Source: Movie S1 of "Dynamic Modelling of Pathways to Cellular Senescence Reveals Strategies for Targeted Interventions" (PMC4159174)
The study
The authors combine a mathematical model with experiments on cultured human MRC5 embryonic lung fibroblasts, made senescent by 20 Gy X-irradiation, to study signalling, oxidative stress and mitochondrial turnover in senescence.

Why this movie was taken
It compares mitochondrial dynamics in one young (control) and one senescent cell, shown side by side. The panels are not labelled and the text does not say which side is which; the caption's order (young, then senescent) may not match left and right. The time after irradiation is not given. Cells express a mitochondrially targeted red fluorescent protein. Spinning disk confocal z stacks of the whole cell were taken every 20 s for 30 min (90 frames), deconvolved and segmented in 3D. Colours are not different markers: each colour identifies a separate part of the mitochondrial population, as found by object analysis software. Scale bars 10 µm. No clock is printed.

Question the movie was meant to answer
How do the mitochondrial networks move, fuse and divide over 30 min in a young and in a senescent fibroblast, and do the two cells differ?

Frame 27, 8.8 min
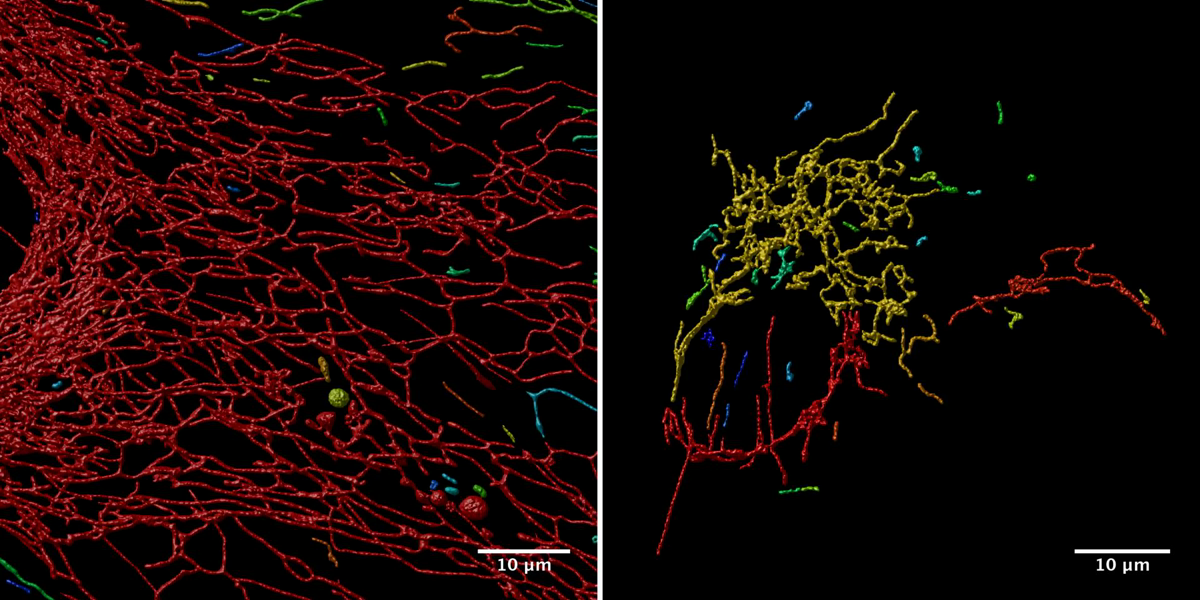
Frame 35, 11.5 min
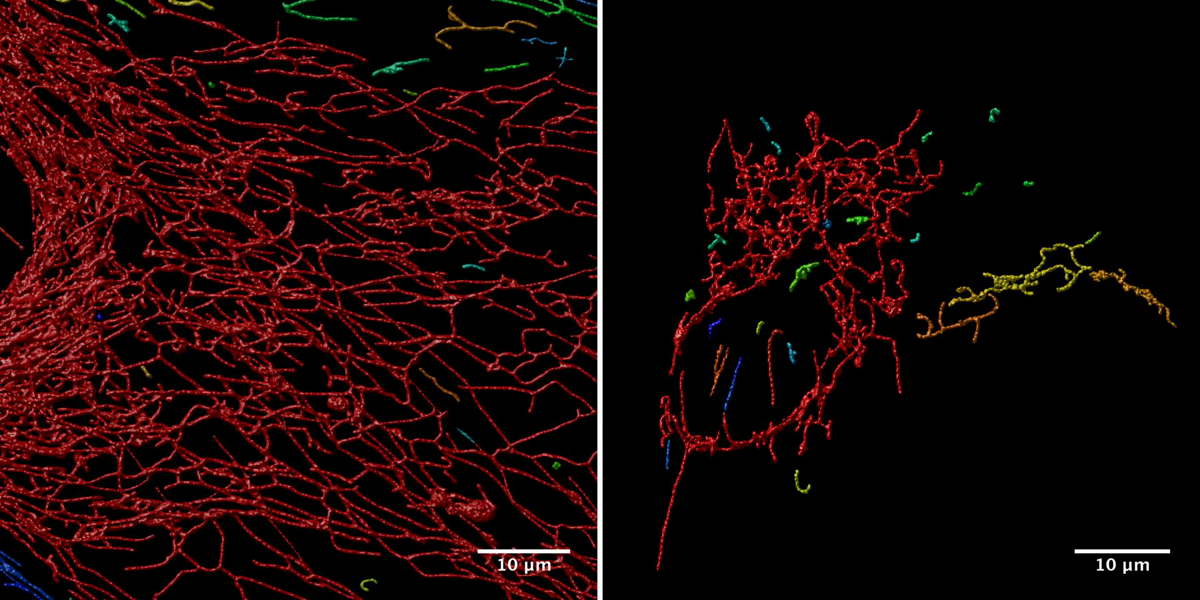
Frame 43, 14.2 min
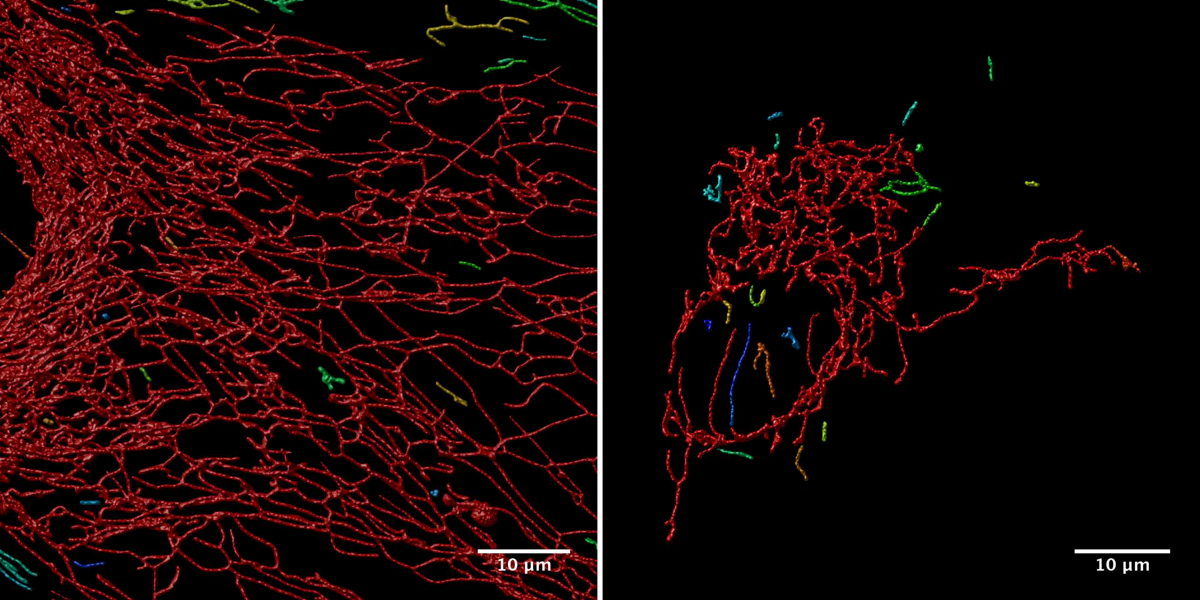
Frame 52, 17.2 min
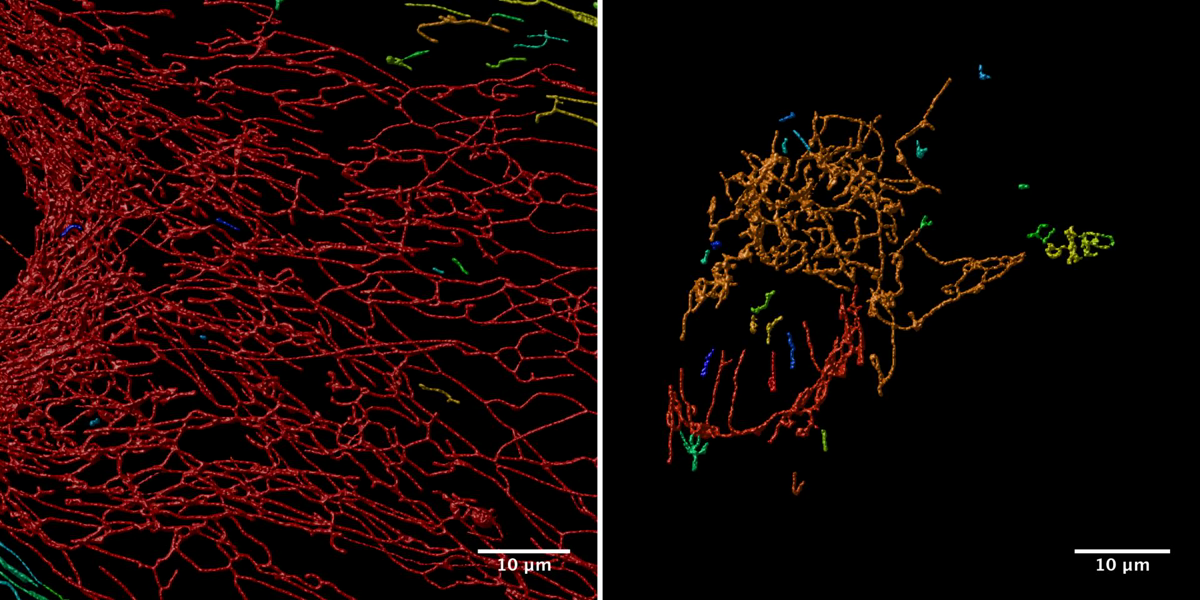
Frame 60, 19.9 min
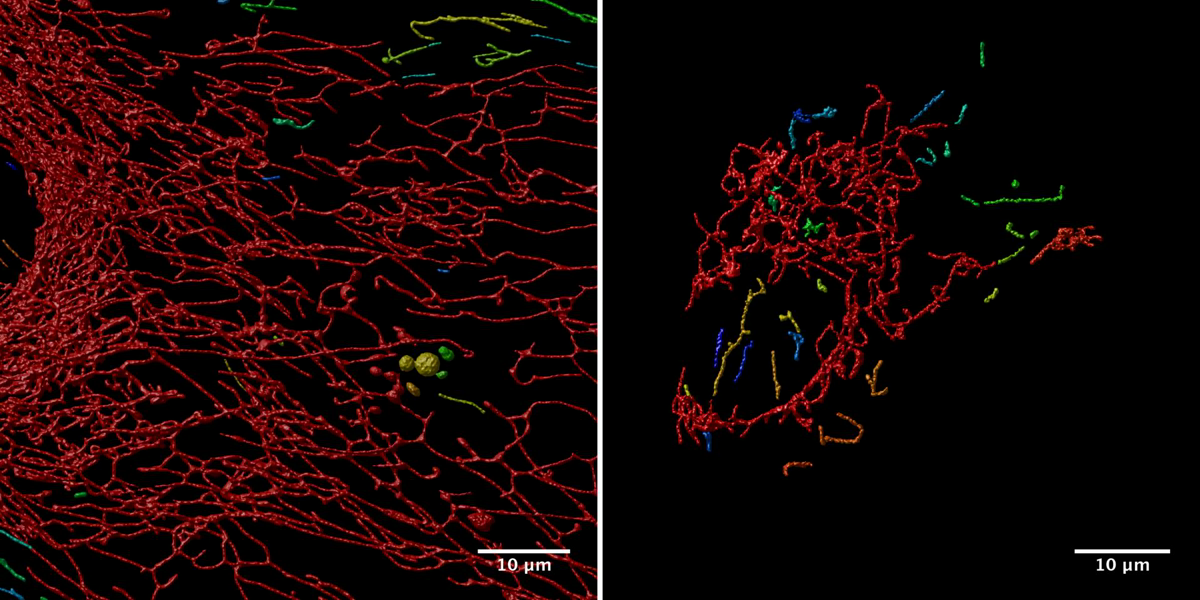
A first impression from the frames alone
Thin tubules become micrometre-scale spheres within one 20 s interval, at three separate sites. Seen: tubules are thin at 7.4 min; rounded bodies are present at one site by 7.8 min, at a second by 8.4 min and at a third at 19.6 min, the largest 2–3 µm across. Most neighbouring tubules stay thin. The smaller cell shows no such spheres. Known: calcium entry, permeability transition, oxidants or imaging light can round or bead mitochondria quickly. Inference: each event is a focal, all-or-none failure of matrix volume control. If the larger cell is the senescent one (unlabelled), such bursts could be a senescence-linked weakness that connectivity measures would miss. Nothing in the background predicts them.

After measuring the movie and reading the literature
Mitochondrial tubules suddenly ball up in senescent cell
In the single irradiated, senescent fibroblast filmed, thin mitochondrial tubes collapsed into round bodies of about 2–3 µm within one or two 20-second steps at three nearby places, and one of the three later joined a tube and flattened back into it; the cause was not tested.

First, the limits. This is one senescent and one control cell, shown only as surface renderings. No potential or calcium reporter, light-dose series or raw stack exists, so the cause cannot be tested here.

What is seen: mitochondria in the larger cell form a dense network of thin tubules. Three times in 30 min a patch of it collapsed into round bodies. At 8.4 min a ball of about 2.8 µm appeared at one site between consecutive stacks; at 19.6 min another reached about 2.5 µm within two stacks; at 7.8 min a cluster of bodies of about 2 µm formed in a more crowded place, where the measured step is weaker. Local tubule loss at these steps is among the largest in the left cell, but the control cell loses as much as 40% in a window by ordinary movement, so the loss alone would not identify the first event.

At the third event only, a wider patch broke up for one frame: 28 pieces, against 5 before and 8 after. Beading reaches roughly 15 µm by eye, but measured thickness did not show it, and tubule length had not recovered five frames later. The three bodies also ended differently. The first faded in about 6 min, the second was still round at the end, and the third joined a tubule and flattened in about 100 s. This makes a rendering artefact unlikely.

The interpretation is partly supported. Figure 6C labels the large cell as senescent. But three events against none, in cells whose mitochondrial area differs about 5.6-fold, is no evidence of a senescence link: about half an event would be expected in the control at an equal rate. Failure of volume control is not shown either. Bodies gained 0.4 to 1.35 times the tubule volume lost, depending on site and frame, so rounding of existing matrix could suffice; swelling is not excluded.

My reading (inference, about 55%) is a focal calcium or depolarisation trigger, possibly provoked by imaging light. The parts are known: calcium-driven pearling, spheroid collapse on uncoupling, light-induced beading in fibroblasts with red dyes, rounding beside wounds. The nearest paper reports threefold more local permeability flickers in irradiated senescent lung fibroblasts. Left over as new are focal spheres lasting minutes, one of which rejoined the network.

The source paper neither mentions nor plots this; its counted box lies away from all three sites. Deciding tests: raw stacks, potential and calcium reporters, light dose, cyclosporin A, and many cells per group scored per mitochondrial mass.

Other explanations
(1) Light damage from repeated whole-cell stacks as the ultimate trigger (about 40%; overlaps the best explanation). For: reversible light-induced beading in fibroblasts with red dyes. Against: illumination is field-wide, the 3 events focal; that work used red chemical dyes in fission-deficient cells. Test: light dose; not run.
(2) Local plasma-membrane lesion with Ca2+ entry (about 20% as trigger). For: wounding rounds mitochondria within seconds, reversibly, with Ca2+; S3's collapsed centre and fragmented surround resemble it. Against: no cell retraction or death seen; seen in worm epidermis with wider spread; 2 of 3 events lack the wide ring. Test: wound marker; not run.
(3) Focal actin-driven fission (about 7%). For: focal actin fragments mitochondrial subsets with rapid recovery (abstract only). Against: micrometre spheres not mentioned there. Test: actin label; not run.
(4) Deconvolution, threshold or focus artefact (about 5%). Against: tubules vanish where bodies appear; bodies persist, drift smoothly and carry stubs; S3 joins a tubule; other tubules in the same frames look normal. For: only surface renderings exist, so hollow bodies and brightness cannot be judged. Test: raw stacks; not available.
(5) Lysosomal or autophagic capture (about 3%). Against: 20 s onset and, for S3, later joining of the network. S2's persistence would fit capture better.
(6) Overlap of tubules: excluded by smooth isolated outlines at S2 and S3, less firmly at S1; explains all 7 control-cell detections.

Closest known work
NEAREST: PMC11612481 (opened): irradiated IMR90 and other senescent cells have about threefold more CypD-dependent local permeability-transition flickers. Same: local, spontaneous, irradiated lung fibroblast. Different: potential loss of seconds; no spheres in the parts read. Left as new: focal, minutes-long spheres, one of which rejoined the network.
PMC5762872 (opened): uncoupler makes tubules shorten to spheroids in tens of seconds to minutes without fission or fusion. Same shape change; cell-wide and drug-induced.
PMC11853634 (opened): fibroblast-specific, reversible, light-induced pearl necklace with red dyes. Cell-wide beads, fission impaired.
PMC13627768 (opened): pearling review citing Landoni 2026 and Ca2+; says a focal non-periodic enlargement is swelling or indeterminate. Landoni itself was not found by search.
PMC7044169 (opened): wounding rounds nearby mitochondria within seconds, Ca2+/MIRO-1 dependent, DRP-1 independent. Imposed injury, worm epidermis.
PMC5056443 (abstract only): focal actin assembly fragments mitochondrial subsets via Drp1; no spheres mentioned.
PMC10691360 (opened): photosensitiser plus light gives global swelling and shortening after 60–80 s in HeLa cells.

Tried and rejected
A roundness detector without an isolation filter fired all over crowded areas of both cells; I restricted it to isolated bodies and checked right-hand hits by eye. Thickness against distance did not show the beading around S3 that is seen by eye. Volume balance at S1 was unusable, and at S3 depends on the frame chosen (0.4x or 1.35x). Tubule loss alone does not separate S1 from ordinary movement in the control cell. Literature searches for spontaneous focal spheres in senescent fibroblasts found no direct precedent; a weak negative from ten title/abstract searches.

